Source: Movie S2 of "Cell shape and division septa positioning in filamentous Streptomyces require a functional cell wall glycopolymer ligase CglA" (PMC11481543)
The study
The authors study CglA, a protein with an LCP and a LytR_C domain, in the filamentous, spore-forming bacterium S. venezuelae. They compare mutants with the wild type in growth, development, cell division and cell wall content.

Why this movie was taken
It shows the cell division protein FtsZ in a cglA mutant (per the main text, the cglA Δ482–581aa strain, which lacks the LytR_C domain); a separate movie shows the wild type. The strain carries ftsZ-ypet under the native ftsZ promoter on the integrative plasmid pNT101. Yellow is FtsZ-YPet, over a greyscale transmitted-light image of the hyphae. Single panel. Spores were loaded into a microfluidic plate, perfused with MYM medium for 4 h to start germination and outgrowth, then switched to spent MYM, at 30°C. Images were taken every 15 min; the printed clock runs from 03:00 h to 28:30 h (what its zero refers to is not stated). Scale bar 10 µm.

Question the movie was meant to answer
Where is FtsZ in the hyphae of this mutant over time, how is it arranged, and what do the hyphae look like?

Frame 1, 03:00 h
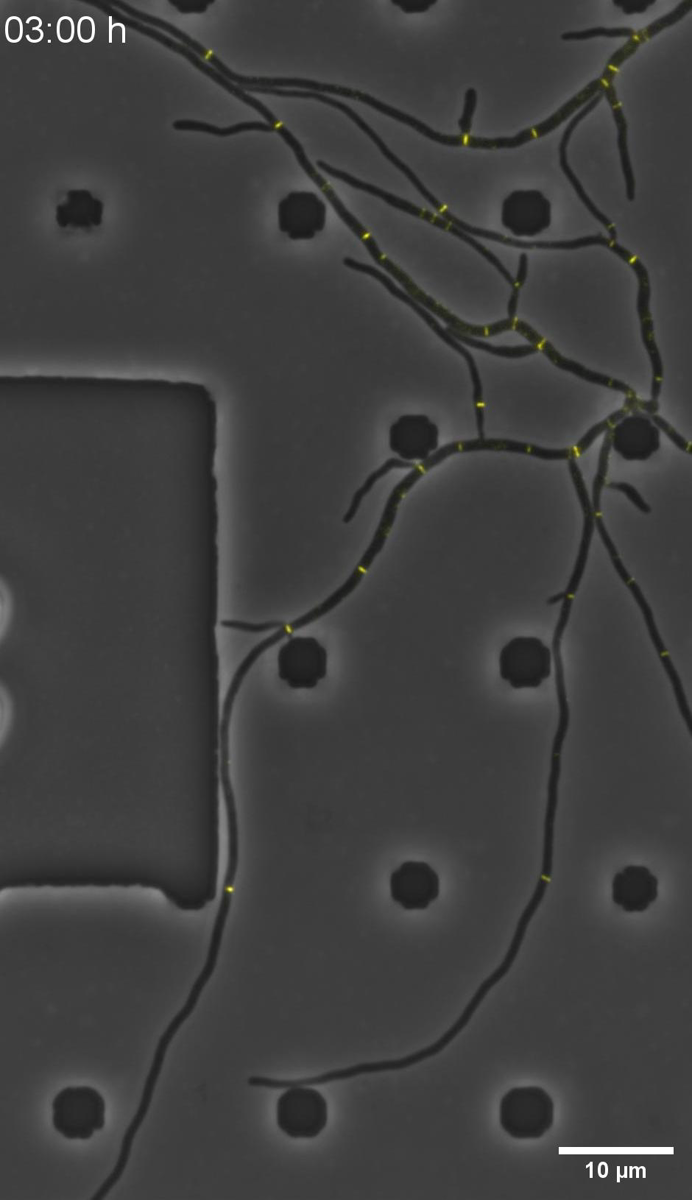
Streptomyces venezuelae grows as branching, multigenomic hyphae. In this genus, DivIVA-organised complexes at the tips insert new wall, so hyphae extend and branch without needing to divide. FtsZ, the tubulin-like division protein, serves two programmes: scattered single rings place vegetative cross-walls that partition a hypha without separating cells, and later, in sporulating hyphae that have stopped growing, ladders of regular rings direct near-synchronous septation into spores. CglA carries an LCP domain, a family that typically attaches glycopolymers to peptidoglycan; this mutant lacks its LytR_C domain. The experiment asks whether a defective envelope protein disturbs growth or FtsZ placement, including the switch to ladders.

At 03:00 h the mutant is in vegetative growth. Its hyphae form an open, branched network, with short side branches that have probably emerged recently. FtsZ-YPet forms sharp, single transverse bands, mostly several micrometres or more apart, several beside branch bases, and fainter speckles in the thicker hyphae that may be unassembled or short-lived FtsZ. The long distal stretches and tips hold few or no bands, as expected where extension outpaces division. No ladder is present. FtsZ can therefore still assemble into rings without the LytR_C domain, although the bands alone do not show that cross-walls are completed.

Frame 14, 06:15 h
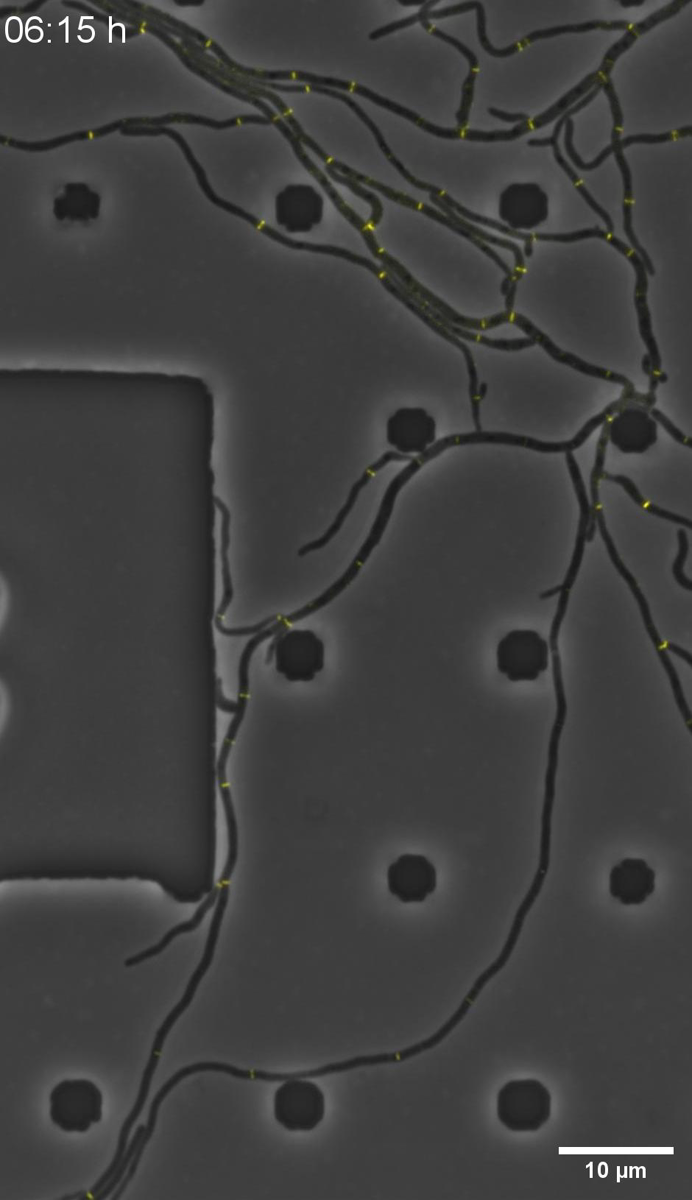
The mutant keeps building its vegetative network: tips extend, new branches emerge and FtsZ continues to form isolated rings, with no switch to ladders. Growth is uneven. The leading tip of the long distal hypha advances several micrometres within the first half hour, whereas some short interior branches barely lengthen, perhaps because the hypha supplies its tips unequally.

FtsZ follows behind extension. Rings now occupy distal stretches that were bare at 03:00, so older wall becomes competent for division after the tip has passed. Along the hypha beside the chamber wall, a branch has grown out next to a ring already present at 03:00, suggesting that the new compartment boundary and the new polarity site lie close together.

Rings are also lost. The long right-hand hypha keeps a mid-length ring for about two hours, then loses it and becomes largely unlabelled. FtsZ may have disassembled after finishing a cross-wall or from an aborted ring; without a wall or membrane marker, these cannot be distinguished.

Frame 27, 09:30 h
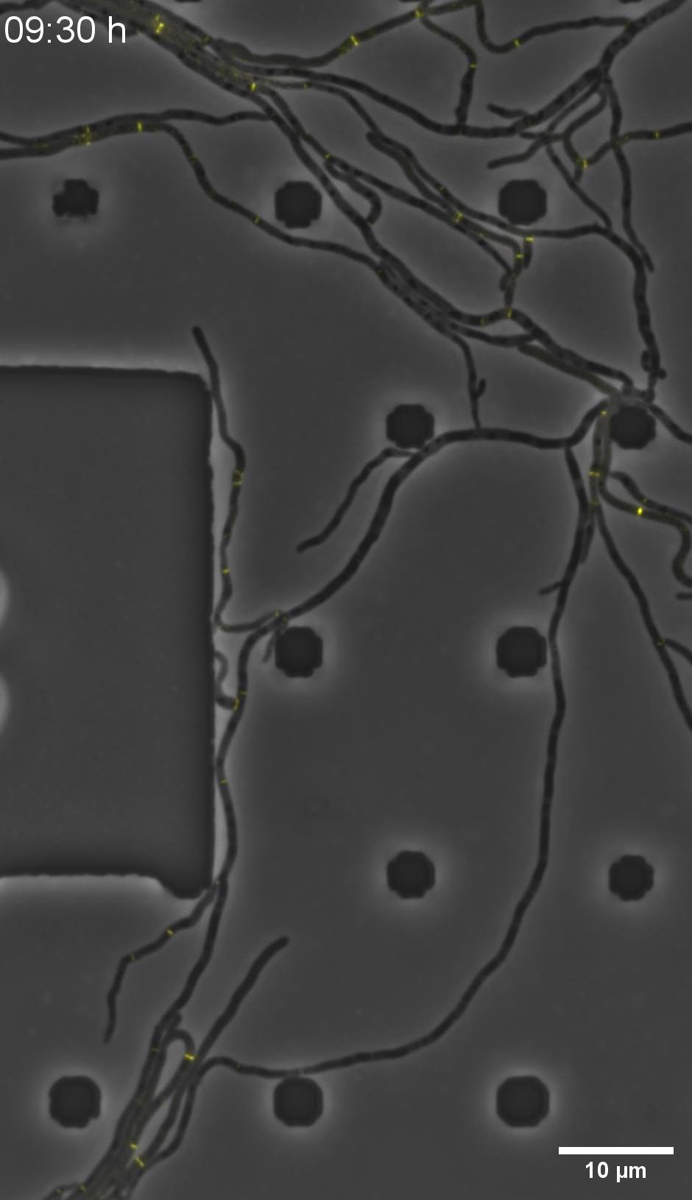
The mutant is concentrating growth and division in its younger hyphae, while much of the older network falls quiet. A hypha emerging from the lower bundle accelerates late, covering roughly 12 µm between 08:30 and 09:30, and the branch along the chamber wall keeps extending. By contrast, the branch below the chamber corner lengthens until about 08:00 and then stalls, and several short interior branches do not grow.

FtsZ follows the same divide. The growing wall branch gains rings, including a close pair. The older trunks lose most of theirs, and their diffuse signal fades too, suggesting that FtsZ levels are falling there rather than rings simply disassembling. Bleaching may contribute, but older hyphae are not visibly replacing the protein. They also develop pale internal patches, perhaps from thinning cytoplasm or early vacuolation.

A few rings, such as those near the contorted interior branch, persist for over three hours, so ring lifetimes differ widely. There is still no sporulation ladder.

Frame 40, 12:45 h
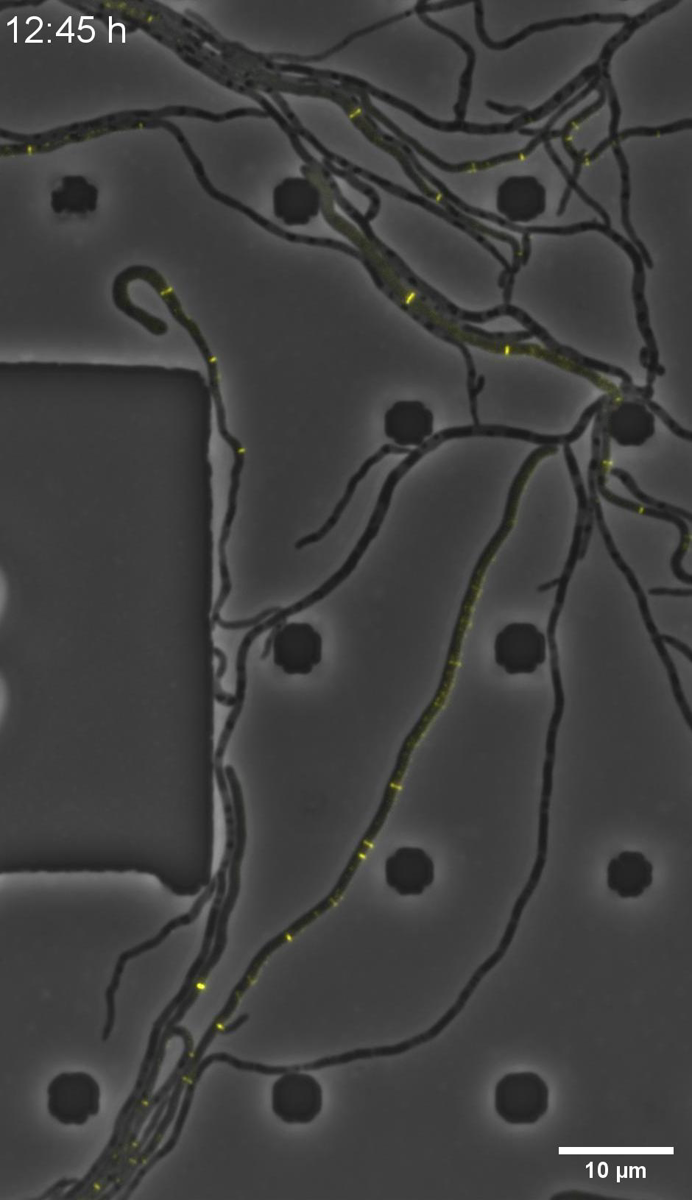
The mutant is now growing through a few vigorous hyphae while the older trunks stay static and pale-patched, losing FtsZ. The hypha from the lower bundle extends about 50 µm, at a fairly steady 15–18 µm/h, slowing only as it meets an older trunk. Such speed probably draws on resources from the older mycelium.

Its FtsZ supports the earlier view that rings follow extension. The new hypha is almost bare until its first ring forms near the base at about 10:45; a second settles further forward by 11:30, and by 12:45 several irregularly spaced rings occupy its older half. Diffuse and speckled FtsZ-YPet also rises further forward, suggesting renewed synthesis and early assembly. This is not yet a ladder, and it could still be vegetative division.

A second, noticeably wide hypha follows the old bundle at about half that speed, roughly 25 µm in all, with high diffuse FtsZ, gaining one bright, persistent ring and then another. The chamber-wall branch advances slowly until 11:00, then thickens and curls into a hook, with rings behind it. Its tip has changed direction, perhaps through uneven wall insertion; a single branch cannot tie this to CglA.

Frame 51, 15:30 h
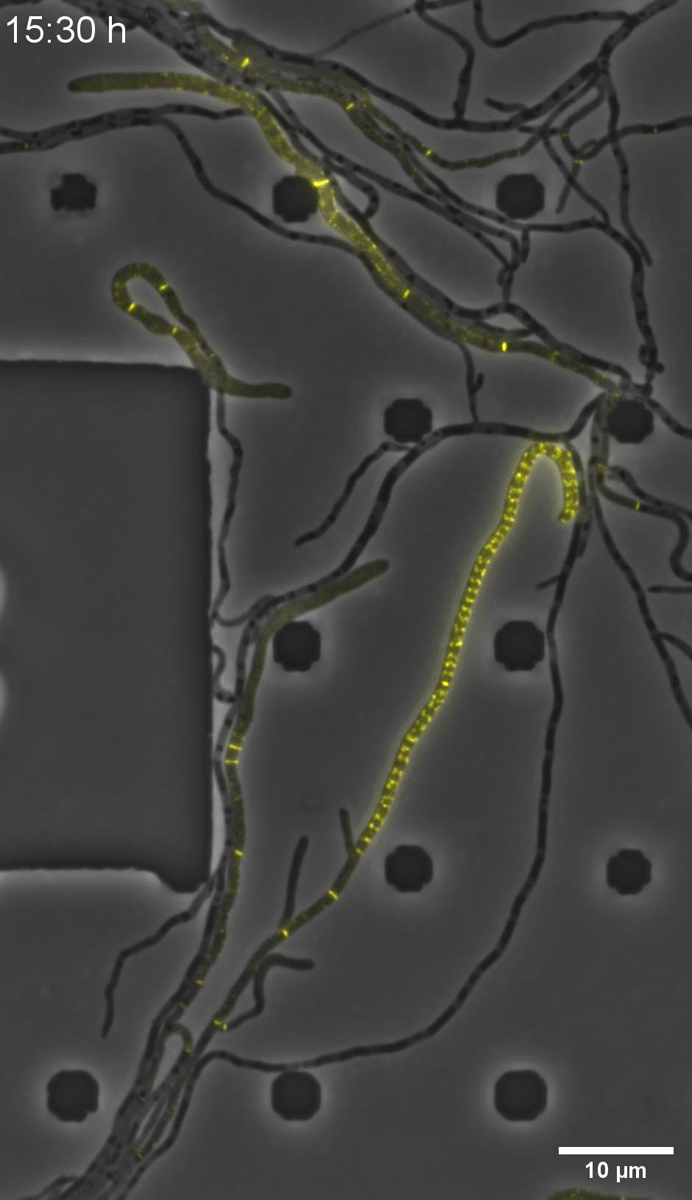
The longest hypha has entered sporulation. Its tip hooks round beside the older trunk and stops by about 13:45. Closely spaced FtsZ bands appear in its older part at 13:00 and reach the hooked tip by 13:30, becoming a regular ladder with rungs about 1 µm apart. The rungs are sharpest around 14:15–14:30; total signal peaks slightly later, at about 14:45–15:00. In other Streptomyces work, SsgB recruits FtsZ to these sites (PMC4852450). The LytR_C domain is thus not needed to assemble a ladder, and the wild-type movie shows nearly the same spacing. The slowing and FtsZ rise noted at 12:45 were probably its prelude, not just contact and vegetative division.

From 15:00 the rungs break into spots while total signal stays high. The wild-type ladder also passes from rungs to spots within a few hours, so this is probably normal remodelling; the hypha shows no clear constrictions yet.

Below the ladder, single rings persist and new branches grow, so commitment is local, probably bounded by a cross-wall. The other wide hyphae keep extending with diffuse FtsZ and isolated rings; the hooked chamber-wall branch has curled right round and grows back past its own base.

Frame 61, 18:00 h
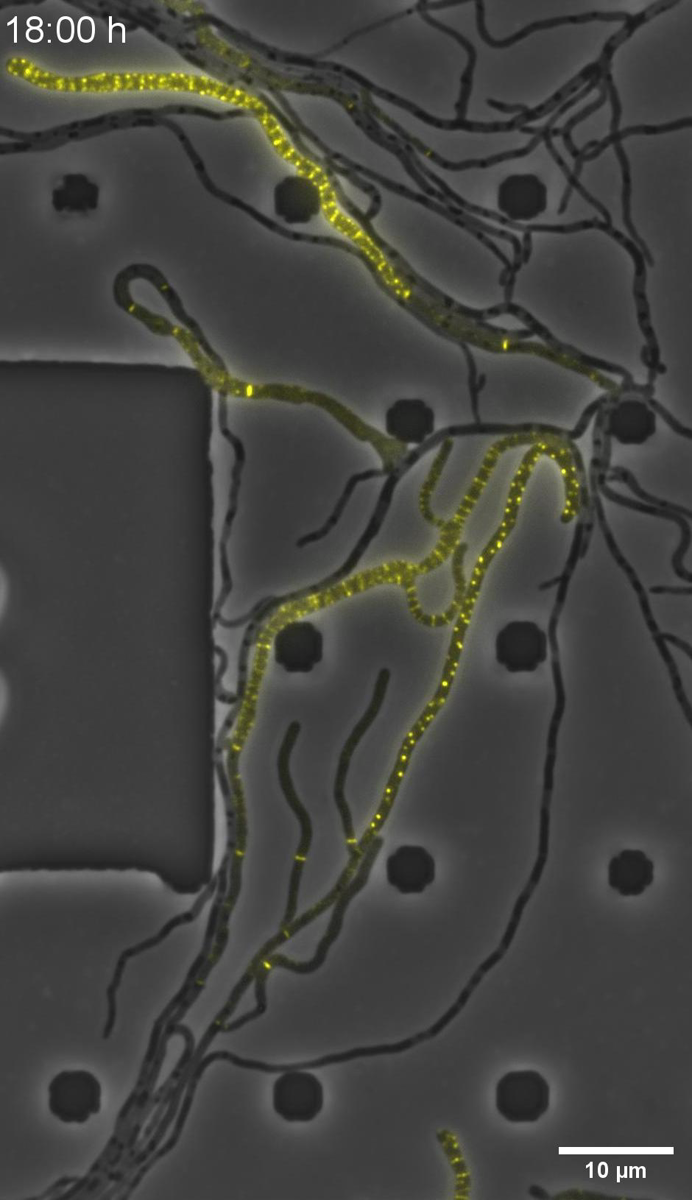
Sporulation is now spreading through the mutant as separate, locally timed commitments. The wide hypha along the old bundle gathers FtsZ into faint bands and spots by about 15:45 while its tip is still advancing some 2–3 µm every quarter hour; the tip stops only at about 16:15, and a strong ladder stands by 16:45. Ladder assembly thus starts before growth has fully ended. The ladder ends where a single ring stood at 15:30, and a ring beyond persists, supporting the idea that a cross-wall bounds commitment.

The middle hypha first splits its tip at 16:00, and the upper fork branches again by 16:45. The polarity complex has probably divided; whether envelope stress from defective CglA or normal crowding causes this is unclear. Its FtsZ rises from the older part forward, then between 17:30 and 18:00 bands appear through every branch, so they behave as one connected compartment.

In the first ladder, FtsZ condenses into regularly spaced spots and dims. That suits rings closing with septa, which weakens the unstable-ring reading, although spore outlines are still not clear. Its basal side branches keep growing, some gaining rings near their bases, without ladders.

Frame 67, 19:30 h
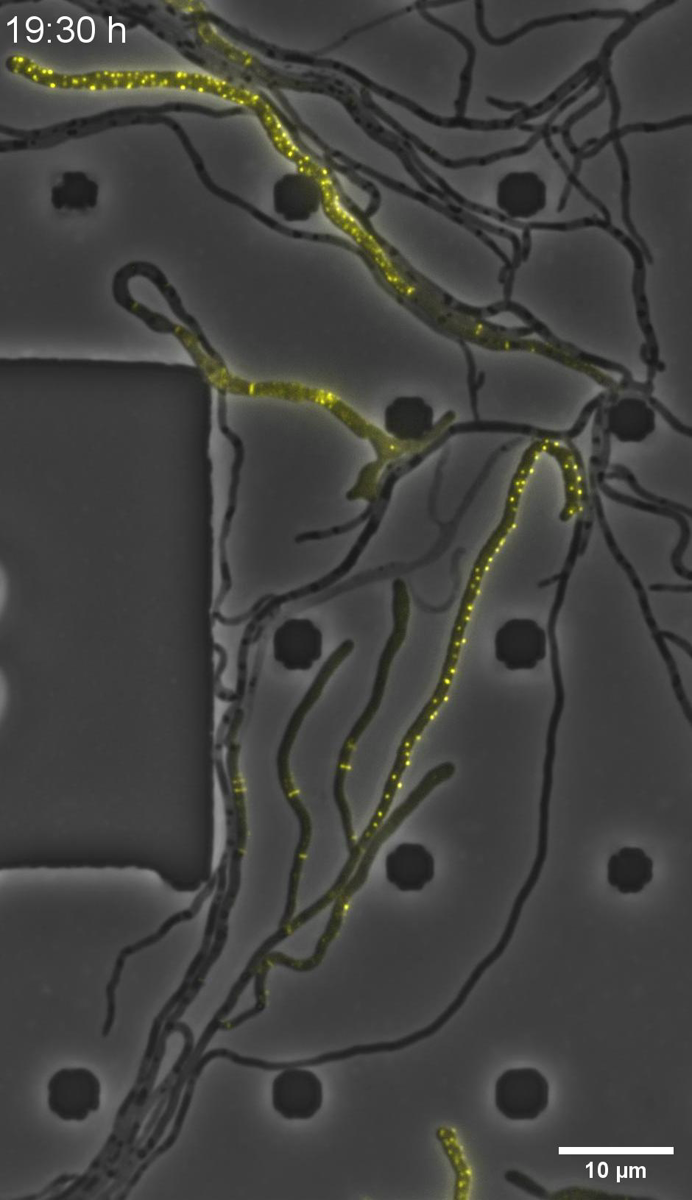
The branched middle hypha lyses at the start of its sporulation division. Its ladder was assembled at 18:00; by 18:15 most FtsZ-YPet has left the trunk and every fork and the hypha looks thinner, and over the next half hour its cytoplasmic density drains too, leaving a pale ghost by 18:45. Losing protein, then density, and probably turgor means the envelope failed, rather than FtsZ simply disassembling. All branches empty at once, supporting one connected compartment without sealing septa. The older segment keeps its cytoplasm and rings, so a cross-wall probably contained the damage. Defective CglA may weaken the wall during growth or septation, but one lysis cannot establish that: in the wild-type movie a growing hypha with little FtsZ also thins and turns into a ghost.

Elsewhere, the wide upper hypha's ladder breaks into spots, repeating the first ladder's course. The first ladder keeps its regular foci but still shows no clear spores. Its two longer basal branches extend 8–9 µm and gain rings. The chamber-wall hypha, blocked at the old trunk, swells and sends out two lobes while adding bright bands behind.

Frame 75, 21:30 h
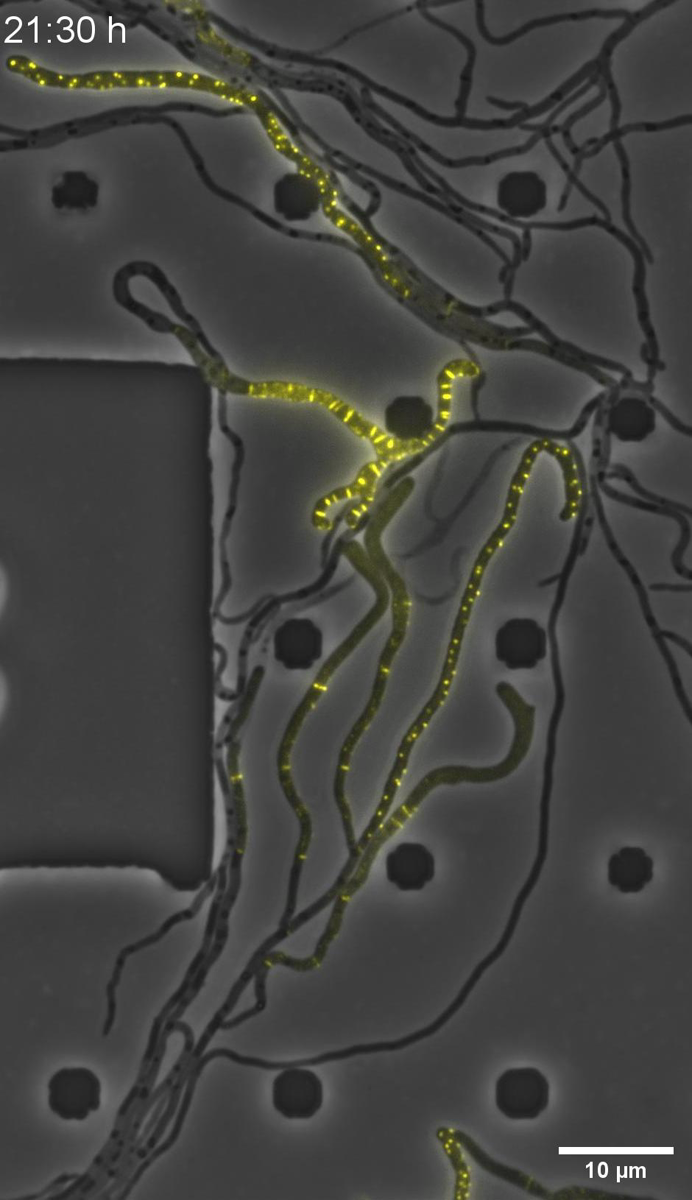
The chamber-wall hypha now commits to sporulation, even though its tip has split. Its lobes grow into three short branches, one rounding the pillar and hooking. As extension slows, FtsZ-YPet gathers into bands at about 20:30–20:45, and by 21:15 a bright ladder fills the trunk and all branches, rings tilting irregularly at the fork. The ladder starts near the earlier single ring at the chamber corner, again suggesting a cross-wall boundary. Unlike the middle hypha, this one has not lysed so far, so branching does not inevitably cause lysis at this stage.

The middle hypha's surviving segment resumes growth: by 21:15 a fresh tip pushes out past the point of rupture, alongside the ghost. The segment is therefore alive and sealed, and its boundary has become a new growth site.

Both earlier ladders remain as foci, without clear spores. The wild type also keeps foci for many hours after its ladders, so their persistence alone does not mean stalled septation; the first mutant ladder still holds about 40% of its peak FtsZ some 6.5 h later, against about 25% in a wild-type ladder.

The first ladder's side branches add roughly 9–14 µm, bending, with diffuse FtsZ and isolated rings, still vegetative.

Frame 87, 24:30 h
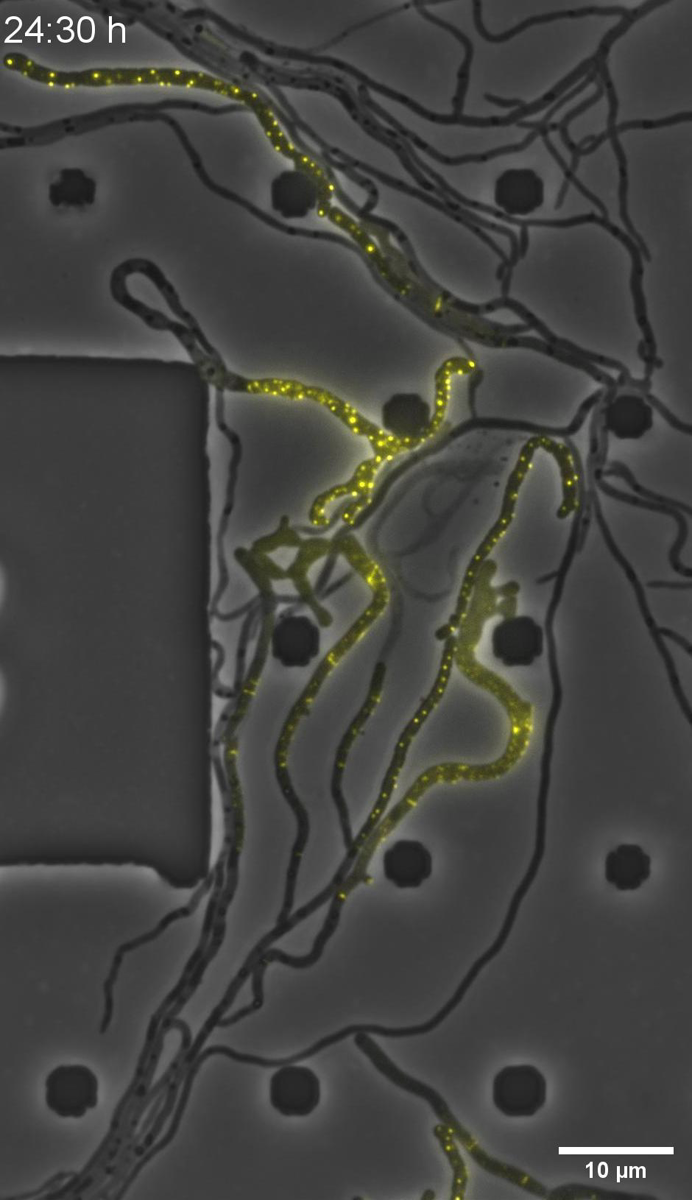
The first ladder's hypha separates at a division site. The right-hand side branch presses into it from about 22:15; by 23:15 the ladder hypha has parted there, and a short segment, about 2 µm long, swings out sideways. The segment and both flanks stay dense, with rounded ends, so complete septa probably sealed them. At least some ladder sites therefore did finish septation, though the pushing may have forced the separation. The upper ladder's hypha likewise kinks and parts beside its pillar by about 24:15. Elsewhere both remain lines of foci without rounded spores.

A second hypha lyses, before any ladder forms. The middle side branch meets the first ladder's hypha at 23:30; by 24:00 its apical stretch is a ghost, with debris near the former tip. The emptied part ends where a ring stood an hour earlier, good support for a sealed cross-wall. A fragile envelope or stress at contact could explain this, but ghosts occur in the wild-type movie too.

The other two side branches survive contact, their tips splitting into several swollen lobes, probably as polar growth sites multiply. FtsZ rises behind them as diffuse signal and uneven foci. The middle hypha's regrown stump has reached the left lobes by 23:30. The chamber-wall ladder breaks into foci by about 23:00.

